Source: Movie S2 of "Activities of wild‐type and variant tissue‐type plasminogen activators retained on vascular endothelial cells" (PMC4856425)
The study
The authors express GFP-tagged tPA, wild-type or mutant, in EA.hy926 cells, a human umbilical vein endothelial cell-derived line, and measure its secretion, plasminogen activation and fibrin clot lysis.

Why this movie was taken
It shows the secretory dynamics of one variant, K-tPA-GFP, in which residues KHRR (296-299) are replaced by four alanines; a companion movie shows wild-type tPA-GFP. Cells were transiently transfected, not stimulated, and kept at 37 °C. Imaging is TIRF (60x objective, 488 nm excitation), which excites only fluorophore very close to the plasma membrane. Grey level is GFP fluorescence; the tPA-GFP is carried in secretory granules. Single panel, a small area cropped from a larger field; the bar at right appears to be a grey-level scale. Acquired at 3.2 frames per s; the printed clock runs from 0:01:00.908 to 0:02:38.056 (h:min:s), about 97 s. No scale bar in the movie.

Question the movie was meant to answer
How does the K-tPA-GFP signal near the plasma membrane behave over time at individual secretory granules?

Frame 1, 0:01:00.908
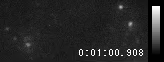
The endothelial cell is holding a few packets of K-tPA-GFP at or just beneath its plasma membrane. Two bright puncta lie near each other, while another bright one sits far across the field near two dimmer ones, which probably lie deeper in the evanescent field or carry less cargo.

Endothelial cells package tPA into small granules and release some without stimulation, as would have to happen here. When a granule fuses, its pore connects the lumen to the outside; GFP, partly quenched in an acidic lumen, should brighten as the pH rises, then fade as tPA disperses. In pancreatic beta cells, tPA-GFP granules are likewise barely visible until they fuse, then fade gradually (PMC11795275). Earlier work on endothelial cells found that tPA leaves unusually slowly, lingering on the membrane where it can activate plasminogen, and that the inhibitor PAI-1 speeds its departure by forming a complex with it. KHRR 296-299 is a known PAI-1 contact site, so replacing it with alanines should weaken inhibition. If PAI-1 sets how long tPA stays, this variant might linger; if the basic patch itself helps tPA hold on, it might leave sooner. Both are guesses at this point.

No release can be identified yet: one frame cannot separate a docked, closed granule from a fused one still retaining tPA. Faint diffuse signal around the far punctum could be tPA spread on the membrane or granules deeper in the cell.

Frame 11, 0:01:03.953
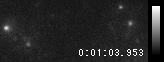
One dim granule has almost certainly fused with the plasma membrane. It sat nearly still and faint for about three seconds, then within a single 0.3-s frame became the brightest spot in the field, with a diffuse halo. An opening fusion pore explains both: the acidic lumen neutralises and unquenches GFP, while some K-tPA-GFP escapes and spreads around the site. A granule merely moving closer to the membrane would also brighten in TIRF, but would not readily produce such a halo. The earlier note put this granule's dimness down to depth or low cargo; acid quenching now looks at least as likely.

The bright core shows that much of the cargo is still at the site, but how long it stays is not yet known. The neighbouring dim granule does not flare, so fusion is local to one granule. The other bright puncta dim modestly but persist, which could reflect slow cargo loss from already fused granules, or bleaching.

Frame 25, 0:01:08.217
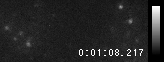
The fused granule loses most of its K-tPA-GFP signal within about four seconds, so at this site the variant does not stay fully anchored. Core and halo both peak 0.3 s after the previous frame, as the pore finishes releasing its first burst; the core then falls to about half in the next 0.6-0.9 s and to roughly a quarter by four seconds, while the halo broadens and thins. Bleaching cannot explain this, because the distant bright puncta keep at least four-fifths of their signal over the same time. Pore closure with reacidification could contribute to the core's fading, but not to the spreading halo. A dim spot remains in place: probably retained tPA, or a resealed granule.

One of the distant bright granules drifts slowly toward its neighbour without flaring, which favours an intact, loosely tethered granule over the slow cargo loss suggested earlier. Two faint puncta beside the fusion site become clearer as the halo clears, perhaps granules it had masked or ones approaching the membrane. A single event cannot show how the mutation affects retention.

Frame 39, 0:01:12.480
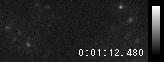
No second full release occurs here; the cell mainly shows granule traffic at the membrane. In the cluster around the earlier fusion site, the brightest K-tPA-GFP punctum stretches into two adjoining spots for roughly a second. The upper part then fades to a faint smear while a compact, dimmer spot remains. A granule briefly visiting from deeper in the cell would do this, as would an elongating compartment shedding a little cargo; without a strong flare and spreading halo, release is unproven.

Across the field, the drifting granule stays nearly still, then shifts toward its neighbour within about a second and dims. Dimming with movement and no halo suggests an intact granule pulling slightly away from the membrane, probably on a cytoskeletal track. Its neighbour remains bright, so bleaching is not the main cause. A faint new punctum elsewhere is probably a granule entering the evanescent field. The faint puncta by the fusion site weaken too, which could mean withdrawal or slow loss of tPA.

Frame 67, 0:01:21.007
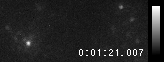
The endothelial cell builds up K-tPA-GFP signal at one spot in the cluster around the earlier fusion site, and this time the signal persists. The compact spot is dim at first. At 1:14.3 a haze appears abruptly around it, lopsided and within a single 0.3-s frame, and thins only a little afterwards; a small granule opening beside the spot could do this. The core brightens strongly only later, between 15.2 and 16.7 s on the clock, then stays bright for more than four seconds and steps up again in the last second as the halo becomes clearer. The earlier release had largely faded over a similar time. One reading is fusion with tPA held at the opening while some spreads, the slow retention expected if PAI-1 cannot bind well. But haze before the core brightens, and a halo without core loss, also fit a granule pressing closer to the membrane over deeper, out-of-focus cargo. A fall in the core with spreading would favour release.

Midway across the cell, another punctum appears, then blurs into a faint smear and disappears within about three seconds: a brief granule visit or a small, rapid release. The granule that drifted earlier continues to dim and shift slightly, consistent with withdrawal.

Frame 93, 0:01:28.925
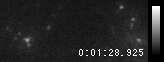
A second granule has probably just fused, far across the field from the first fusion site. It had sat dim and nearly still in this place since the movie began, about 27 s, so it was probably docked long before it opened. Within the last 0.6 s its core brightened and a broad haze of K-tPA-GFP appeared around it, lopsided toward the cell's middle. As before, this fits a pore opening that neutralises the lumen while some tPA spreads; how much stays at the site is not yet known.

In the cluster, the bright spot stretches between about 23.7 and 25.0 s, and its brighter part moves aside, leaving a dimmer spot behind. The halo weakens without a new spreading wave, so the previous note's retained-tPA reading now looks less likely than granules shifting position or depth.

A punctum arrives midway across the cell and persists for over five seconds without a halo, probably an intact, tethered granule. The drifting granule stretches, pairs with a fainter spot and partly regains brightness, which weakens the idea of steady withdrawal.

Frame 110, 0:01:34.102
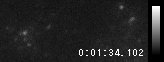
The second granule's fusion is now much better supported, because its K-tPA-GFP disperses quickly. More than half of the core signal and much of the lopsided haze are gone within 0.9 s. The rest of the haze thins over the next second or two, while a dim spot stays in place for the remaining four seconds, fainter than the granule was before it opened. The fall is about as fast as at the first site, so the variant does not hold most of its cargo at either opening. The residue could be a small retained tPA fraction or a resealed, reacidified granule. The neighbouring granule that has stayed bright throughout argues against bleaching.

In the cluster, the main spot stays bright until about 1:32.9, then splits within one 0.3-s frame into spots that separate and dim over the next second, one moving away from the old position. With no spreading wave, this looks like closely packed granules, or a dividing compartment, being moved along the membrane. Some cargo loss cannot be excluded.

The drifting granule and its fainter partner draw together into one elongated spot, while the mid-cell punctum slowly dims, perhaps retreating slightly.

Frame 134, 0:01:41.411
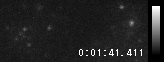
The granule that drifted earlier, together with its fainter partner, may be starting a third release. The pair first stretches and dims into two weak spots by about 1:37.8. Over the last 2.4 s its K-tPA-GFP signal then rises steeply and gathers into one compact, bright core with slight haze. The haze could mean a pore opening and unquenching GFP, but this rise is slower than the first site's flare and comes with movement, so granules overlapping or pressing closer to the membrane fit equally well. A spreading halo as the core falls would decide it. The neighbouring granule keeps its brightness.

In the cluster, the main spot's old position empties within about 1.2 s, while a dimmer spot beside it persists for six seconds. Without a halo, movement remains likelier than release.

Three faint puncta appear briefly elsewhere, probably visiting granules, though small releases are possible. The mid-cell punctum stays and is not progressively dimming, which weakens the earlier suggestion of retreat.

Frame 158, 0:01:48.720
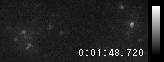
A third release has probably occurred, but in the cluster rather than at the granule flagged before. At 1:42.3, within one 0.3-s frame, broad K-tPA-GFP haze surrounds the cluster's upper spot and a dim punctum beside it, and both brighten; most of the haze clears by 1:43.8 and almost all by 1:45.1. Such transient haze fits a small granule opening and its tPA dispersing, as at the second site. The upper spot survives, so the dim neighbour is the likelier source, though crowding leaves this uncertain.

The former drifting granule stays compact and bright for over seven seconds, with no spreading wave or sustained core loss. That weakens the third-release reading at this site and favours an intact granule near the membrane, although fusion with strongly retained tPA remains possible.

In the cluster, the lower spot becomes two-lobed from about 1:45, probably as another granule arrives, and the upper spot shifts within about a second after 1:46.3. A dim spot just beside the upper one flares for one frame at 1:48.1 and fades over the next 0.6 s while haze spreads around it and lingers, possibly another small release. A new punctum appears beside the dimming mid-cell one, probably a visiting granule.

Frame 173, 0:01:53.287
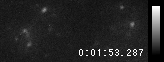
A newly arrived granule is held at the membrane and then carried along it with its K-tPA-GFP apparently still inside. A dim punctum had just been sliding toward this place; after a brief gap a compact, bright one lights up within about 0.6 s, probably the same granule dropping close to the membrane. It stays bright and nearly still until 1:52.4. It then moves a short way toward the cluster in about 0.6 s and stops, losing roughly half its signal but not breaking up. Brightness without a spreading halo, followed by directed movement, argues against fusion, although fusion with strongly retained tPA could also light up abruptly in place. A short motor-driven step along the cytoskeleton is the likeliest cause of the move, and the dimming probably reflects a slight retreat from the membrane.

In the cluster, haze gathers around the lower spot by 1:49.6, its core brightens by 1:50.2, and both weaken over the next second or so. A small release could do this, but the signal then splits into a short chain of spots whose middle one fades, so granule rearrangement fits at least as well.

The former drifting granule dims slightly in place without a spreading wave. The mid-cell punctum loses about a third of its signal and its new companion is gone by 1:50.2, consistent with a brief visit.

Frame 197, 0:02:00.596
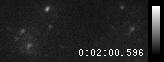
The endothelial cell has very probably begun another release, in the group of several puncta on the side with the brightest granule. The group's lowest spot dims until about 1:58.2 and recovers slightly; at 2:00.3 its core signal nearly doubles within one 0.3-s frame, and K-tPA-GFP haze appears with it. By 2:00.6 the core is already falling while the haze spreads well beyond it. An opening pore that unquenches GFP and lets some tPA spread would explain this. A granule nearing the membrane over deeper cargo remains possible; fading of core and haze together would favour release.

The spot above it blurs into a weak streak by 1:54.5, then returns compact and bright by 1:56.9. That recovery argues for a granule changing position or depth with its cargo retained, not for fusion.

Across the field, the brighter of the isolated pair moves slowly away from its partner and dims, mostly after 1:58. Without a spreading wave, transport with slight withdrawal is likeliest, though slow cargo loss is possible. The brightest granule shifts slightly but keeps its signal, so bleaching is not the main cause.

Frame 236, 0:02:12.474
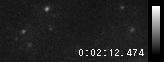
The release suspected at the group's lowest spot is now much better supported: its haze and much of its core signal fade together by 2:02.4, the test set earlier. K-tPA-GFP dispersing through an open pore explains this more simply than a granule backing away, though retreat cannot be fully excluded. The remaining core weakens further by 2:04.6, then a dim spot stays in place for about eight seconds, either a small retained tPA fraction or a resealed, reacidified granule. As at the earlier probable release sites, most of the variant is not held at the opening. Without the wild-type movie, this does not tell us what the mutation changes.

Otherwise the cell is quiet. The spot above stays compact and strengthens slightly, supporting an intact granule. The pair's moving member nearly stops and keeps a weaker signal for twelve seconds without a spreading wave, so prompt release is unlikely; slow loss or slight retreat remains possible. The brightest granule stays anchored and dims only slightly.

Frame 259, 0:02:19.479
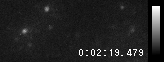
One granule of the isolated pair, slightly the brighter at 2:12, may leak a little K-tPA-GFP or tilt away from the membrane. Around 2:14.6-2:14.9 a small lopsided haze surrounds its core. Over the next four to five seconds the granule alternates between compact and blurred and loses about a fifth of its signal, leaving a weak, elongated spot in place. Slow release through a narrow or flickering pore would explain the haze, but the core never flares, so a granule tilting or sinking deeper fits about equally well. Its partner stays compact, which argues against a focus shift.

In the group across the field, the spot above the earlier release site strengthens gradually until about 2:18.3, then holds steady and stretches slightly. In the final 0.3 s it brightens sharply, shifting slightly and gaining a faint halo. This granule, so far read as intact, may now be fusing; closer approach to the membrane is the alternative, and a spreading halo with core loss would decide it. The dim residue at the earlier site persists, fading only slightly.

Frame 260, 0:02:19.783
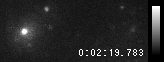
The granule above the earlier release site has almost certainly fused with the plasma membrane, making this the clearest opening since the first. Within one 0.3-s frame its core jumps from moderate brightness to the top of the grey scale without moving appreciably, and a broad K-tPA-GFP halo surrounds it, reaching past the dim residue of the earlier release. Sudden lumen neutralisation, unquenching GFP, together with escape of some cargo explains both. Approach to the membrane would not readily give so wide a halo, and the neighbouring granules do not brighten, so illumination did not change.

The modest brightening in the frame before was probably final approach, a narrow pore before it widened, or the pore opening late in that exposure. The halo's rapid reach suggests that some tPA is freely mobile, probably in the fluid beneath the cell, although glare from the core may add to it. Much cargo still sits at the opening; because the core is clipped, its early loss may be hidden, and retention cannot yet be judged.

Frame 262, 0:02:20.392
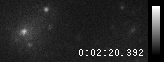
The fused granule is now rapidly losing K-tPA-GFP through its open pore, which passes the test set earlier: core loss together with a spreading halo. The core shrinks but stays near the top of the grey scale for the first 0.3 s, then drops to a moderate, ragged spot in the next 0.3 s, while the halo thins and reaches farther, toward the neighbouring granules. Outward spread followed by dilution suggests cargo diffusing freely, probably in the thin fluid layer under the cell. Reacidification after resealing usually takes seconds elsewhere, so it is unlikely to account for so quick a fall, and the brightest granule nearby keeps its signal, arguing against bleaching.

About 40% of the peak core signal is gone in 0.6 s, much the same as at the first and second sites, although clipping at the peak may hide some early loss. A remnant still marks the opening, so some variant may be held there; whether it lingers is the next question. The earlier site's dim residue looks slightly clearer, probably because the overlying halo has thinned rather than because it gained cargo.

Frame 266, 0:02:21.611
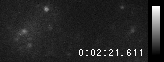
The fused granule is still losing K-tPA-GFP, but more slowly than in the first moments after opening. The core falls to clearly dimmer over about 1.2 s, nearly half of it in the first 0.3 s, and the halo thins. This suggests two pools: freely diffusing tPA that leaves almost at once, and a smaller fraction leaving slowly because it sticks to the membrane or lumen or is held behind a narrowing pore. Just over a second of decline cannot yet show how long this remnant lingers.

A dimmer spot becomes distinct beside the core by 2:21.0, then weakens, while a fainter one lies farther out. They could be neighbouring granules unmasked as the halo clears, patches of bound tPA, or pieces of the collapsing compartment.

The brightest granule keeps its signal, again arguing against bleaching. Across the field, the blurred granule of the former pair persists as a weak, slightly more compact spot, so it has not fully emptied or withdrawn.

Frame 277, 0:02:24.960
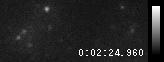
The fused granule's halo has almost cleared and its core has weakened further, mostly by about 2:23.7, yet a dim K-tPA-GFP spot still marks the opening five seconds after fusion. Most cargo therefore left quickly, while a minor fraction remains, either bound at the site or shut inside a resealed, reacidified granule. This repeats the pattern at the earlier probable release sites.

Beside it, the fainter outer spot brightens over roughly the first 1.2 s, shifts slightly toward the fusion site, then holds as a compact punctum brighter than the remnant. A gain in signal while the halo fades argues against simple unmasking or a patch of bound tPA, correcting my earlier emphasis; an intact granule approaching the membrane is likelier, with no spreading wave to suggest fusion.

A faint punctum midway across the cell comes and goes within about 1.5 s, probably a brief visit. The far blurred granule persists weakly, and the brightest one stays anchored with its signal intact.

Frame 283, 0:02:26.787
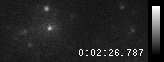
Another granule has almost certainly fused, this time the dim mid-cell one, lying between the brightest granule and the group where the last release occurred. A punctum has occupied this place almost without moving since about 1:23.7, so the granule had probably been docked for about a minute before opening. It stays faint and still until 2:26.2 and brightens modestly by 2:26.5. One frame later its core outshines the brightest granule, inside a broad K-tPA-GFP halo. The sequence matches the last clear fusion: a one-frame small rise, possibly final approach, a narrow pore or an opening late in the exposure, then abrupt neutralisation of the lumen with some cargo escaping. Its earlier dimness probably reflected acid quenching, at least in part. Much cargo still sits at the opening, so retention cannot be judged yet. The brightest granule barely changes, ruling out an illumination jump.

The punctum that had settled beside the previous fusion site stretches toward that site by 2:25.6 and is nearly gone by 2:26.2, without a halo. This suits an intact granule being pulled along and away from the membrane, though a small release is possible. The previous site's remnant persists, slightly dimmer.

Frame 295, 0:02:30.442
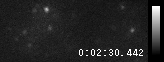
The newly fused granule empties most of its K-tPA-GFP almost at once, confirming release by the same test as before. Within 0.6 s its core drops from the brightest spot to a moderate one while the halo spreads and thins; over the next second or two the haze largely clears. A dim spot then holds its place, with little further loss, until 2:30.4. The two-phase pattern repeats: a mobile pool leaves quickly, and a small fraction stays bound or is shut in a resealed granule. The brightest granule keeps its signal, so bleaching is not responsible.

Across the field, what appears to be the blurred granule of the former pair stays weak and elongated until 2:29.8, then becomes compact and clearly brighter within 0.6 s. It therefore still holds cargo, favouring the earlier tilt-or-retreat reading over substantial leakage. It may be moving closer to the membrane or beginning to fuse; without a clear wide halo, this is undecided.

A faint punctum emerges beside the brightest granule, probably an arriving granule.

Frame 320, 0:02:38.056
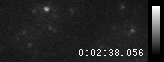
The far granule of the former pair has fused: its earlier brightening was the start of a flare. Its core climbs over three frames to a peak at 2:31.1, about four times its resting signal, and a broad K-tPA-GFP halo spreads around it by then. Core and halo fall together, about 40% of the core signal within 0.6 s, which passes the release test used before. The opening is more gradual than at the last two clear fusions, whose flares came essentially in one frame, and about 40% of the peak is still there after four seconds rather than roughly a quarter; a pore that widens slowly or stays narrow is a reasonable guess. A compact spot remains in place and ticks up in the very last frame, too briefly to interpret. Its partner does not change, arguing against bleaching or an illumination jump.

At the previous fusion site, the remnant fades slowly until it is about as dim as the granule was before it opened, still visible 11 seconds afterwards. A faint spot beside it from 2:32.9 is probably an arriving granule.

Across the movie, most K-tPA-GFP leaves the clear fusion sites within seconds and a small fraction lingers. This movie alone cannot say whether the mutation causes that.

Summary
The endothelial cell carries K-tPA-GFP in small granules that move along and near the plasma membrane, and it releases some of them without stimulation. At the clear fusions, a nearly still granule brightens abruptly as its pore opens, probably because the acidic lumen neutralises and unquenches GFP. Cargo then spreads as a halo, and the core fades within seconds.

The first near-certain opening came at 1:03.9 and had largely faded by 1:08.2. A second site opened at about 1:28.9 and lost more than half of its core within 0.9 s. Probable, weaker releases followed at 1:42.3 and 2:00.3, and smaller haze bursts at 1:14.3 and 1:48.1 are possible ones. Three clear openings ended the movie, at 2:19.8, 2:26.8 and 2:30.4-2:31.1; the last opened over about 0.9 s and emptied less completely. Each left a dim remnant.

Between these events, granules arrived, drifted, paired and withdrew, and one made a short directed move at about 1:52.4-1:53.0. Granules near the release sites changed little during each event, so bleaching was not the main cause of the fast loss. Over the whole movie one still, bright granule lost about two thirds of its signal without any step, so slow fading by itself is not evidence of release.

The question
At individual fusion sites, K-tPA-GFP flares, spreads and mostly disappears, falling to about half its peak core signal in roughly a second and to 25-40% after four seconds, while a small fraction lingers for longer. The frames from 2:19.8 to 2:25.0, 2:26.8 to 2:38.1 and 2:30.4 to 2:38.1 show this best, with 1:03.9-1:08.2 and 1:28.9-1:34.1 in support. Many other puncta persist without a release signature.

The movie answers the descriptive question clearly for these few sites, but only partly overall: persistent bright puncta could be intact granules or fused ones retaining tPA. In the companion wild-type movie, eight abrupt brightenings kept a median of about two thirds of their peak after four seconds (range 36-95%), against about 28% (24-40%) at six sites here. This points to weaker retention of the variant, the opposite of what lost PAI-1 binding alone would predict. It is one field of each, and some wild-type brightenings lack a clear halo and could be arriving granules, so many measured events are still needed.

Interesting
1. Loss has two phases, and the remnant at the 2:26.8 site was still visible 11 s later, by then no brighter than the granule before it opened. It could be membrane- or lumen-bound tPA, or cargo in a resealed granule. The two phases are fairly certain; the cause is not. Brief external acidification would quench exposed GFP but spare a resealed granule, and a soluble lumenal GFP would test binding.

2. Most openings were complete within one or two 0.3-s frames, but the far granule took about three, and the 2:19.8 and 2:26.8 flares had a small rise one frame earlier. This could be final approach, a narrow pore, or simply an opening partway through an exposure. Confidence is low. Faster imaging with a pH-insensitive lumenal tag would separate depth from pH.

3. Some granules waited long before fusing: the second site held a still punctum for about 27 s, and the 2:26.8 site for about a minute. Meanwhile the brightest granule stayed for tens of seconds without a visible release. It may be less acidic, closer to the membrane, richer in cargo, or already fused and retaining tPA. The waiting is solid if each punctum is one granule; the interpretation is open. Ammonium chloride, a docking marker and external acid quenching would help.

